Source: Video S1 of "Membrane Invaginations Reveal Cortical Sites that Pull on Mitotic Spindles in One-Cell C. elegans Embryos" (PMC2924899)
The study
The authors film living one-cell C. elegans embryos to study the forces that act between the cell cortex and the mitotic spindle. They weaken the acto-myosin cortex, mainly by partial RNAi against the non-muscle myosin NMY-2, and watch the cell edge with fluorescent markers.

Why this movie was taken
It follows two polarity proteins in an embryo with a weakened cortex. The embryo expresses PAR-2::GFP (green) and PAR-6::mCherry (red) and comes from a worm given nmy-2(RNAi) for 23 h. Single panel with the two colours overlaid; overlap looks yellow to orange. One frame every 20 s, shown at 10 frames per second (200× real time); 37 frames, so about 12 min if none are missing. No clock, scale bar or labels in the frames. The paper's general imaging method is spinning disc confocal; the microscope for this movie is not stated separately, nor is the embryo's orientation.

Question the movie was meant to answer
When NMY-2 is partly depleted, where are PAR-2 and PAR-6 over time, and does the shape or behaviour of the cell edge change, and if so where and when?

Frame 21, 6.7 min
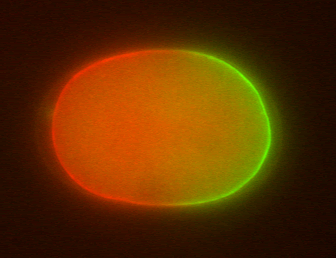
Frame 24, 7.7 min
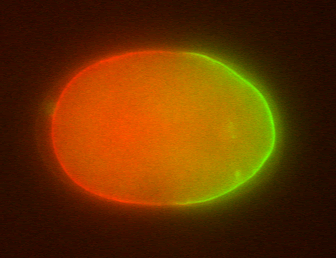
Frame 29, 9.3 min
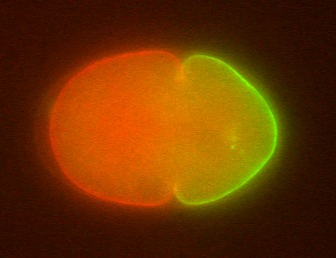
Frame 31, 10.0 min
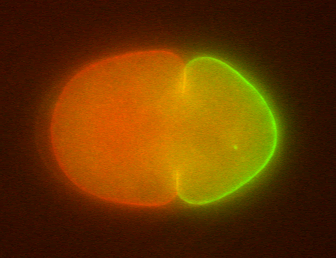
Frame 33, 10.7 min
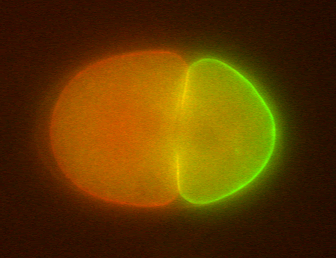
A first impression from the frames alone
The PAR-2 cortex is drawn inward as a spike with a notch at its base, while the PAR-6 cortex stays smooth. Frames: at 8.0 min a thin PAR-2-bright spike projects inward from the cortex. At 8.3 min the cell edge is indented exactly at its base, and the spike slants toward the presumed posterior spindle pole. No similar event is seen on the anterior cortex. Established: cortical dynein complexes pull on astral microtubules, more strongly at the posterior in anaphase. Inference: with NMY-2 reduced, single pulling sites deform the membrane instead of only moving the spindle, so each spike could report where a force generator acts. The local notch favours pulling over internal assembly of PAR-2.

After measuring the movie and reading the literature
Posterior membrane spikes are the paper's reported invaginations
In one worm embryo with a weakened cell cortex, a thin thread of the posterior edge carrying PAR-2 is seen pointing inward in 2 of 37 frames, with a dent at its base; this is real, and it is the very phenomenon the source paper reports and tests.

What cannot be tested here comes first: this movie shows no microtubule, dynein or membrane marker, so the cause of the spike is not shown in this embryo.

What is seen is real. As the furrow starts, the posterior edge carries a thin inward thread of PAR-2 in 2 of 37 frames of one embryo, on the side opposite the first furrow. The edge at its base turns from convex to concave, by 0.7 px in frame 25 and 2.2 px in frame 26, and relaxes in frame 27. The thread is roughly 2-2.6 um long if the egg is 50 um long. Each channel is rescaled per frame, but that cannot create a shape.

Two measurements narrow the first reader's reasoning. The thread points within 5-12 degrees of a PAR-2 dot cluster that may mark the pole, but it also lies within 6-18 degrees of the perpendicular to the edge, so direction alone is no evidence for pulling. And the PAR-6 edge shows no spike, but sensitivity is limited: pasted spikes were found 124 of 126 times at full PAR-6 contrast and only 33 of 126 at half contrast. A PAR-6 tube could have been missed, especially as tubes last about 2.5 s and frames come every 20 s.

The shape repeats in both other movies, each of one embryo, with a membrane marker. In Video S2 a tube stands on a notched posterior base. In Video S3 tubes appear after cytochalasin D, and none is clear in the 19 nocodazole frames. This argues against a mere PAR-2 aggregate.

The interpretation is the source paper's own. The legend says this movie shows the formation of invaginations, and the text cites it for PAR-2 in them. In other embryos the authors show membrane continuity and conical bases, none in 14 nocodazole embryos, and fewer, though not zero, after loss of G-alpha, GPR-1/2, LIN-5, LIS-1 or DYRB-1. They argue against endocytosis. A later study uses invaginations as a pulling read-out. Anterior invaginations do occur in the counts, so the supported contrast is a posterior bias, not exclusivity.

The only residue is whether PAR-2 membrane breaks off and gathers at the pole. No transfer was tracked, this movie is too slow, and Figs 1 and S1A partly anticipate it. The finding is real, well explained and already published in this paper.

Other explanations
1) PAR-2 aggregate touching the rim (about 1%). For: free puncta exist. Against: notch, and same shape with PH::GFP.
2) Endocytic tubule (about 2%). For: blobs and puncta; dots persist after nocodazole in S3. Against: no EEA-1 co-localisation and force-generator dependence, authors' data on other embryos.
3) Passive fold or ruffle at cytokinesis (about 2%). For: timing at furrow onset, flattening of the flank, and direction no different from perpendicular. Against: thin straight thread; nocodazole and spindle cutting remove invaginations (paper; cutting data not shown).
4) Display, drift, focus or splice artefact (below 1%). Against: local shape change in two consecutive frames; repeats in 2 of 2 movies.
Separate question, domain contrast: that anterior spikes are missed through low sensitivity or low PAR-6 content is open. The paper counts 20.4 +/- 21.8 anterior against 57.8 +/- 13.8 posterior (n = 5), so anterior events occur and only a posterior bias is supported.

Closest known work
PMC2924899 (source, opened): same movie, phenomenon, interpretation and tests; nothing essential is left as new. PMC6214656 (opened by keyword): uses invaginations as a read-out of cortical pulling, citing the source; differs in light-controlled recruitment and PH::eGFP::LOV marker. PMC5552355 (opened by keyword, no match for invagination): dynein/dynactin only. PMC1876258 and PMC3335856 (search results only, not opened): early endosomes and RAB-5 in polarity, relevant to the vesicle rival.

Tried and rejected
Polar edge residual: swamped by the furrow and tracking jumps; replaced by chord sagitta. First rim-contrast measure: wrongly said the red rim vanished, though visible; replaced. First paste-in test: too generous because the patch held the bright base; redone with shaft only, and power fell from 124/126 to 33/126 at half contrast. Pointing toward the puncta cluster as evidence of pulling: withdrawn, since the edge perpendicular points nearly the same way. Red gain 1.4-1.5 saturated the display. Spike rate per area: not attempted, two snapshots cannot support it. Microtubule, dynein and membrane tests cannot be run on these movies.

